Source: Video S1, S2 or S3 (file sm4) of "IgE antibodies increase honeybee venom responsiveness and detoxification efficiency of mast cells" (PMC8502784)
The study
The authors expose cultured mouse and human mast cells to honeybee venom, with or without sensitization by serum from venom-injected mice, and test how IgE bears on the cells' responses and on venom toxicity.

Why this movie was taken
It is one of three matched films of mouse fetal skin-derived cultured mast cells, incubated overnight with control (PBS) serum, venom-immune serum, or venom-immune serum pre-treated with anti-IgE; the frames do not say which serum was used here. Cells in chamber slides were exposed to 10 µg/ml venom. Single panel, merged confocal fluorescence: Fluo-4 (green) reports calcium; avidin-sulforhodamine (AvidinSR, red), present in the medium, binds granule material exposed at the cell surface and so reports degranulation; To-Pro-3 (turquoise) marks dead or dying cells. The paper states 60 min of recording, but the printed clock runs from 0 to 13 min in the frames available. Scale bar 20 µm.

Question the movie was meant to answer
Do calcium, degranulation and viability signals change in individual mast cells after venom is added, and if so when and in how many cells?

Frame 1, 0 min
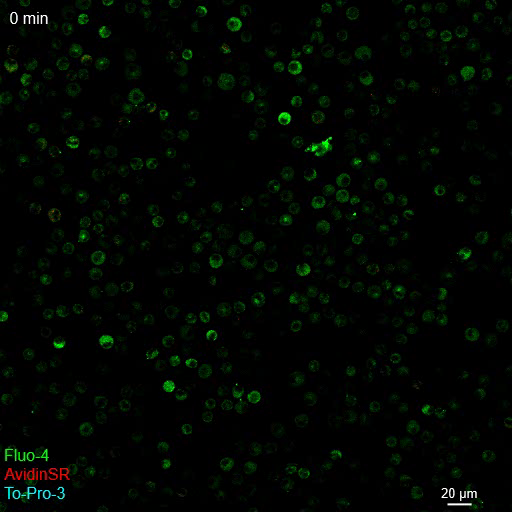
These mast cells, grown from fetal mouse skin, are packed with secretory granules in which histamine and proteases are held on heparin-rich proteoglycan. Normally, antigen cross-links IgE on the FcεRI receptor, stored calcium is released, calcium then enters from outside, and granules fuse with the plasma membrane. Avidin binds the exposed, negatively charged heparin, so AvidinSR marks degranulation. Honeybee venom can also bypass IgE: from other work, MCD peptide can activate mast cells directly, and melittin can permeabilize membranes. The order of signals helps separate these outcomes: calcium followed by AvidinSR without To-Pro-3 suggests regulated secretion, whereas To-Pro-3 entry means the membrane has failed.

At the start the population is largely at rest. Most cells are round and intact, with low, uneven Fluo-4; the mottling probably reflects granules and nuclei that differ from the cytosol in dye signal. A minority are brighter, through higher calcium or simply more dye or a better focal position. One ragged, bright cell or cell cluster stands out and may be adherent or already damaged. Faint AvidinSR on a few cells suggests slight prior granule exposure, and no clear To-Pro-3-filled nuclei appear, so viability looks high. This frame alone cannot show which serum was used.

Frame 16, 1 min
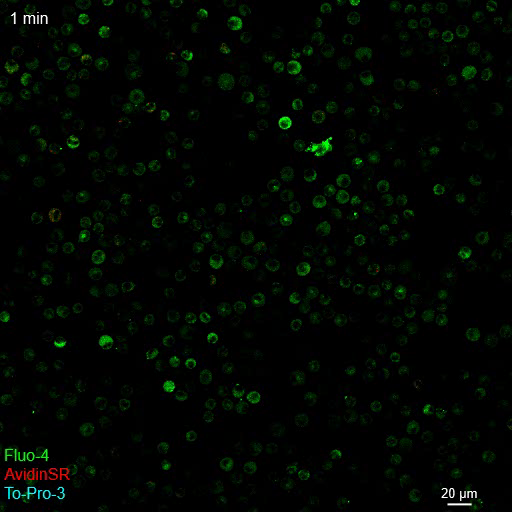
The mast cells remain at rest through this first minute. No calcium rise spreads through the population: the same minority stays bright in Fluo-4, and the small differences in other cells are no larger than frame-to-frame flicker. AvidinSR stays confined to the few cells that already carried it, so there is no new wave of granule exocytosis, and no nuclei fill with To-Pro-3, so membranes are still holding.

In other work, both FcεRI cross-linking and melittin can raise mast cell calcium within seconds to a few minutes. This quiet minute could mean that venom has not yet been added or has not reached an effective dose, but a lag is equally possible: in mouse skin, IgE and antigen left a longer gap between signalling and secretion than substance P did [PMC5996070]. The frames do not mark the venom's addition.

The bright round cell drifts a few micrometres, as a loosely attached cell would, while the ragged one stays in place. That favours adherence, and its retained Fluo-4 without To-Pro-3 argues against an openly ruptured membrane.

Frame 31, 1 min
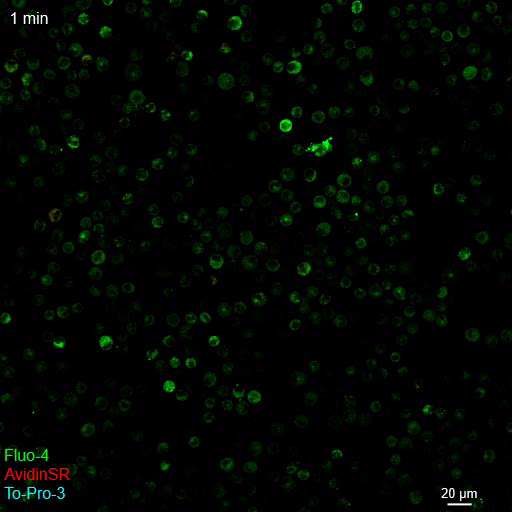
The mast cells are still at rest, holding cytosolic calcium low and keeping their granules inside. Fluo-4 does not rise across the population or in any clear group of cells, AvidinSR stays on the same few cells, and no nucleus takes up To-Pro-3. Neither IgE-dependent signalling nor venom-driven membrane leakage is therefore detectable yet. The sparse AvidinSR is not growing, which fits old granule exposure or a few cells damaged in handling better than ongoing secretion.

The bright round cell keeps drifting slowly and several neighbours shift slightly, as loosely settled cells do. Its Fluo-4 pattern now looks more even, but a small roll or a change in the optical section would explain that without a calcium change. The ragged cell or cluster keeps its outline and stays anchored. Its slight dimming in places is also too small to count as a calcium response or dye loss. This stretch extends the baseline against which a venom response can be judged.

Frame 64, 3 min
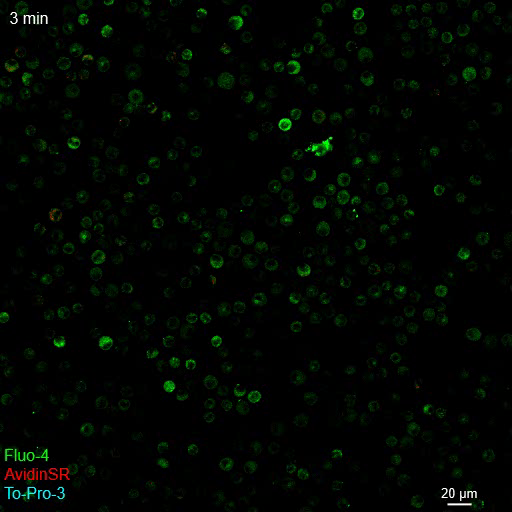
The mast cells still show no venom response at 3 min: Fluo-4 stays low in most cells, AvidinSR remains on the same scattered few, and no nucleus fills with To-Pro-3. Resting cells keep cytosolic calcium low by pumping it out and back into stores, and that balance appears undisturbed here, without even a few cells starting a sustained rise. The population's Fluo-4 instead slips by several percent, as slow bleaching or dye loss would produce. The longer quiet fits either venom that is not yet acting at an effective dose or a lag between receptor signalling and secretion, and the frames do not separate them.

The bright round cell now shows a strong rim around a darker ring and a brighter centre. Its total signal has not clearly risen, so rotation or a different optical section through its granules and nucleus explains this better than a calcium change. The ragged cell or cluster stays anchored and excludes To-Pro-3, with only slight changes in its fainter parts, so it shows no sign of new membrane failure.

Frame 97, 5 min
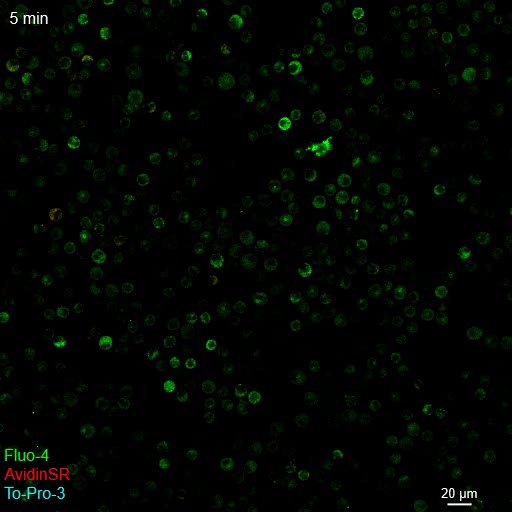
The mast cells are still at rest at 5 min: they hold cytosolic calcium low, keep their granules in and exclude To-Pro-3. No group of cells starts a sustained Fluo-4 rise, and small differences between individual cells come and go as they shift or roll.

AvidinSR remains on scattered cells. One cell near the ragged one now shows it as a small patch on one side, where it was speckled before. Without a preceding calcium rise in that cell, rotation bringing already exposed granule material into the optical section is likelier than fresh exocytosis, though a tiny local release cannot be excluded.

The bright round cell has changed from a bright centre to an off-centre dark area, probably its nucleus or a granule-rich region. This supports the earlier reading that it is turning, not signalling. The ragged cell or cluster keeps its body in place while its thin tips shift slightly, as flexible processes on an anchored cell could, and it still holds its Fluo-4.

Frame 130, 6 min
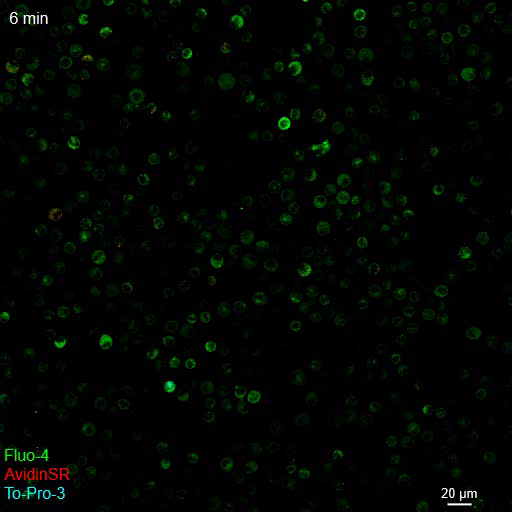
The first mast cell has now lost its membrane barrier, while the rest of the population stays at rest. To-Pro-3 enters this one round cell late in the interval and strengthens over about half a minute to 6 min, showing that the dye can cross its membrane and bind nucleic acid. The cell was already among the brighter in Fluo-4, which only drifted down before To-Pro-3 appeared. Its small brightening at entry is no larger than To-Pro-3 itself would add to the merged picture, so no calcium surge can be read there. It carries no AvidinSR, so this looks like membrane failure without detectable degranulation. It still holds Fluo-4, probably because the leak is recent or partial. Melittin could cause this, but one cell among hundreds could equally be background death.

The ragged cell or cluster begins to fade soon after 5 min, its thin tips first and then its body, and has lost nearly half its Fluo-4 by 6 min, far more than its neighbours. It still excludes To-Pro-3, so retraction, a slow loss of dye or calcium signal, or a slow move out of the optical section is likelier than rupture. Elsewhere, Fluo-4 and AvidinSR show no coordinated rise.

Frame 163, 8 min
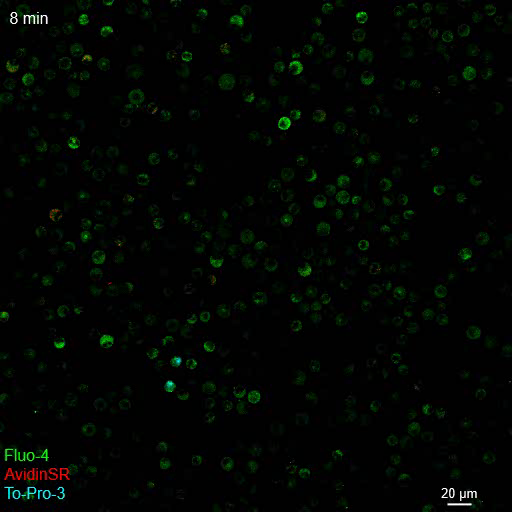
A second mast cell has now lost its membrane barrier, while the rest of the population still holds low calcium. To-Pro-3 fills this cell within about 20 s at roughly 7.5 min, about 20 µm from the first. Its Fluo-4 was modest, with no rise beyond what the incoming To-Pro-3 adds and no AvidinSR beforehand, so this again looks like permeabilization without detectable secretion. The first cell stays stained while its Fluo-4 declines, as expected if dye leaks from it. Melittin is a candidate, but two cells among hundreds could still be background death.

The ragged cell or cluster keeps fading in place until its Fluo-4 has almost gone by about 7.5 min. The loss is continuous, and neighbours stay visible, so the field did not shift. A lysed nucleated cell should take up To-Pro-3, and none appears; dye draining from an anucleate remnant, or gradual lifting out of the optical section, is likelier.

As the clock turns to 8 min, a previously unlabelled cell gains a small, bright AvidinSR patch at one point on its rim, and the patch grows over the last few frames. Its Fluo-4 does not rise and it excludes To-Pro-3, so this may be a first local granule fusion, not yet a wave.

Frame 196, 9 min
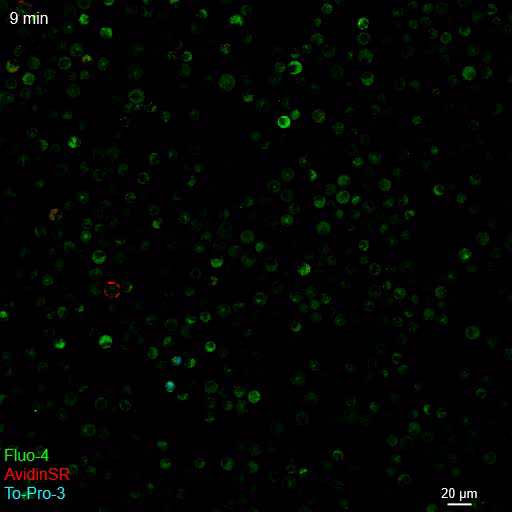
One mast cell is now degranulating, the first clear secretory event in this film. Its AvidinSR signal began as a small patch on one side at about 8 min, spread quickly into separate patches around the rim, then brightened into a broken ring by 9 min. That pattern fits granules fusing at many sites on the plasma membrane, with their heparin-rich matrix staying attached and binding avidin. Rotation cannot explain a ring that both fills in and intensifies.

The cell excludes To-Pro-3, so this looks like regulated exocytosis, not lysis. Its Fluo-4 stays dim, however. The triggering calcium rise may have been brief, local or poorly reported by sparse dye. Venom peptides or IgE could be the trigger, and one cell cannot separate them.

A trace of AvidinSR also appears on a cell at the field edge, perhaps another onset. The two To-Pro-3-positive cells remain stained, one dimmer, and no third joins them. Most cells stay quiet, so responses remain asynchronous.

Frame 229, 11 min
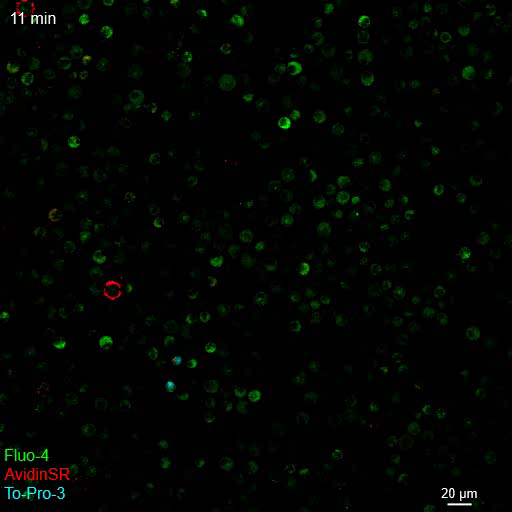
Degranulation is now spreading to more mast cells, though still one cell at a time. The first secreting cell keeps exposing granule matrix: its broken AvidinSR ring thickens and joins up over about two minutes, with a few specks just outside that may be shed granule material. Continued fusion and avidin still binding to already exposed heparin could both contribute.

The trace on the field-edge cell was indeed an onset, as AvidinSR there has become a patchy ring. From about 10 min, a third cell, toward the same side of the field, gains speckled AvidinSR around its rim, and tiny new spots appear elsewhere, too sparse to call.

These cells exclude To-Pro-3, supporting regulated exocytosis, yet none shows a clear Fluo-4 rise, so the calcium trigger remains unseen. They are far apart, which favours differing individual thresholds over a signal relayed between neighbours. The two dead or dying cells stay stained and no third joins them. From about 10 min the second of them also carries a few AvidinSR specks on one side. These come some two and a half minutes after To-Pro-3 entered, so avidin is probably reaching granules through its failed membrane, and this cell should not be counted as a secretor. Over this interval secretion gains cells while lysis does not.

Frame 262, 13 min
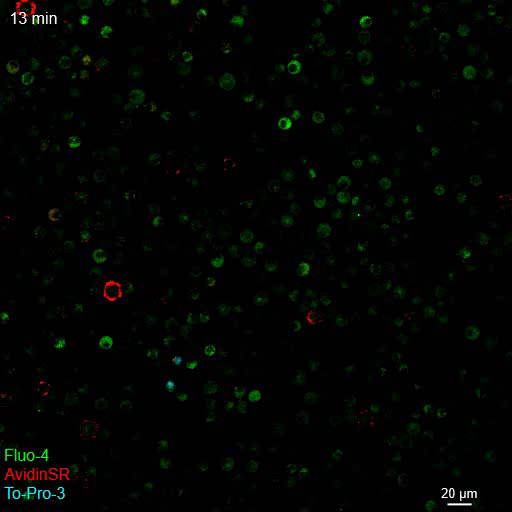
Degranulation is now recruiting mast cells faster: the three clear secreting cells at 11 min have become about nine with AvidinSR rings or arcs, scattered across the field, and roughly six more carry only rim specks. One new cell begins with faint rim specks just after 11 min and builds an AvidinSR crescent by 13 min. Another turns a few spots into a partial ring, and a large cell gains specks all round its rim within the last minute or so. The first cell's ring has closed and thickened, so in this optical section its surface is almost encased in exposed granule matrix. This one-to-two-minute build-up from separate sites suggests successive granule fusions within each cell.

The newly secreting cells exclude To-Pro-3, and the count of dead or dying cells stays at two, which supports regulated exocytosis over lysis. The second dead cell keeps its few AvidinSR specks without building a ring. Fluo-4 still shows no clear preceding rise, and the population's signal keeps slowly falling, as bleaching or dye loss would produce. Scattered onsets fit a common stimulus crossing different cell thresholds, probably venom, but they do not distinguish IgE from direct activation, and most cells remain quiet.

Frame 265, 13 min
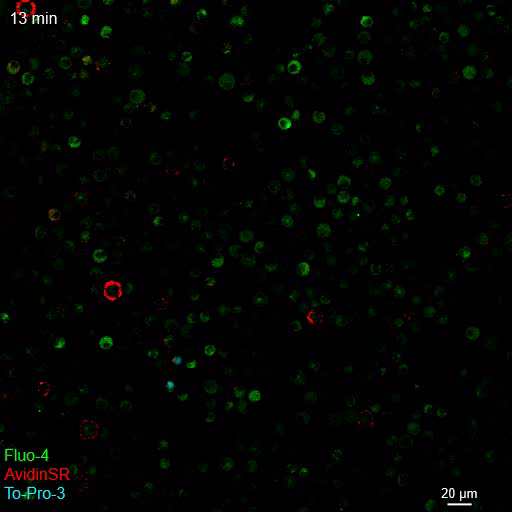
Secretion is still building in some mast cells over these last few seconds, although no new cell clearly begins to degranulate. The crescent-bearing cell and the large cell with specks all round its rim each gain about a fifth to a quarter more AvidinSR, continuing their rise of the previous minute. The first cell's closed ring and the arcs on most other secretors change little, which fits heparin-rich matrix remaining attached to the cell surface instead of dispersing at once. The cells are therefore at different stages, some still exposing granules while the earliest is nearly covered.

To-Pro-3 remains in the same two cells, and Fluo-4 shows no sustained rise in either secreting or quiet cells. By 13 min, a small minority of cells has therefore degranulated with membranes still excluding dye, far more than have died. The calcium trigger remains undetected, and the frames do not separate IgE signalling from direct venom activation.

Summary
Mast cells store histamine and proteases on heparin proteoglycan; a rise in calcium normally drives granule fusion with the plasma membrane, exposing heparin that AvidinSR binds. For the first 5 min these cells stay at rest, with low, patchy Fluo-4, AvidinSR on only a few cells and no nucleus filled with To-Pro-3. One cell's membrane fails by 6 min and a second by 8 min, both without visible prior secretion. From just after 5 min to about 7.5 min a ragged, bright cell or cluster fades steadily away without taking up To-Pro-3, probably as a remnant losing dye or by lifting out of the optical section.

Degranulation begins at about 8 min, when one cell gains a patch of AvidinSR that becomes a broken ring by 9 min and a closed, thick one by 13 min. Three cells are clearly secreting at 11 min. By 13 min about nine carry rings or arcs and roughly six more have rim specks. These cells exclude To-Pro-3, so regulated exocytosis is likelier than lysis. Most cells remain quiet. No population-wide calcium rise appears; Fluo-4 falls by about 30%, probably by bleaching or dye loss.

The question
The movie answers the question partly. Degranulation changes clearly: new AvidinSR starts at about 8 min and reaches about nine clear secretors among several hundred cells by 13 min. Viability changes little: To-Pro-3 marks one cell at 6 min and two from 8 min on. Calcium shows no sustained rise in any secreting cell, although brief or local transients, weak loading or the falling baseline could hide one. The frames do not mark venom addition, so delays after exposure are unknown.

In the two films that appear to be its matched partners, a few cells also take up To-Pro-3 within 13 min but no new AvidinSR rings form; AvidinSR comes later there, mostly as whole-cell staining. The few deaths here therefore need not be linked to secretion, and the rim-type secretion probably depends on the serum, which would make this the film with venom-immune serum. That assignment is an inference. The delayed onset and prolonged exposure of granule matrix resemble IgE-driven more than substance P-driven secretion in mouse skin [PMC5996070], but do not prove IgE dependence. The final responding fraction lies beyond these frames.

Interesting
1. Some strong secretors are large: the first measured about 13 µm before its ring formed, and another's early ring spans about 15 µm, against a median near 10 µm for the population. Others are of ordinary size, so size is not a requirement. Nor are all dim: these two had middling and bright Fluo-4 before secreting. Larger cells may simply hold more granules. Confidence is low, because an optical section cuts cells at different heights. Granule content, FcεRI and a ratiometric calcium sensor, measured before venom, could test this.

2. Granule matrix stays on the cell surface for minutes as a dense shell, which broadens from about 17 to 18 µm across on the first cell as it thickens. Retained proteases there might degrade venom peptides locally. Retention is well supported; the protective role is a guess. Imaging labelled melittin with and without heparinase or protease inhibitors, with To-Pro-3 as the readout, could test it.

3. A cell carrying AvidinSR from the start gains only about a quarter more signal while previously unlabelled cells become strong secretors. Earlier exposure may leave a cell refractory, or damage may have exposed its granules. Confidence is low, from one easily followed cell. Tracking many pre-labelled cells, then adding ionophore, would show whether they can still secrete.

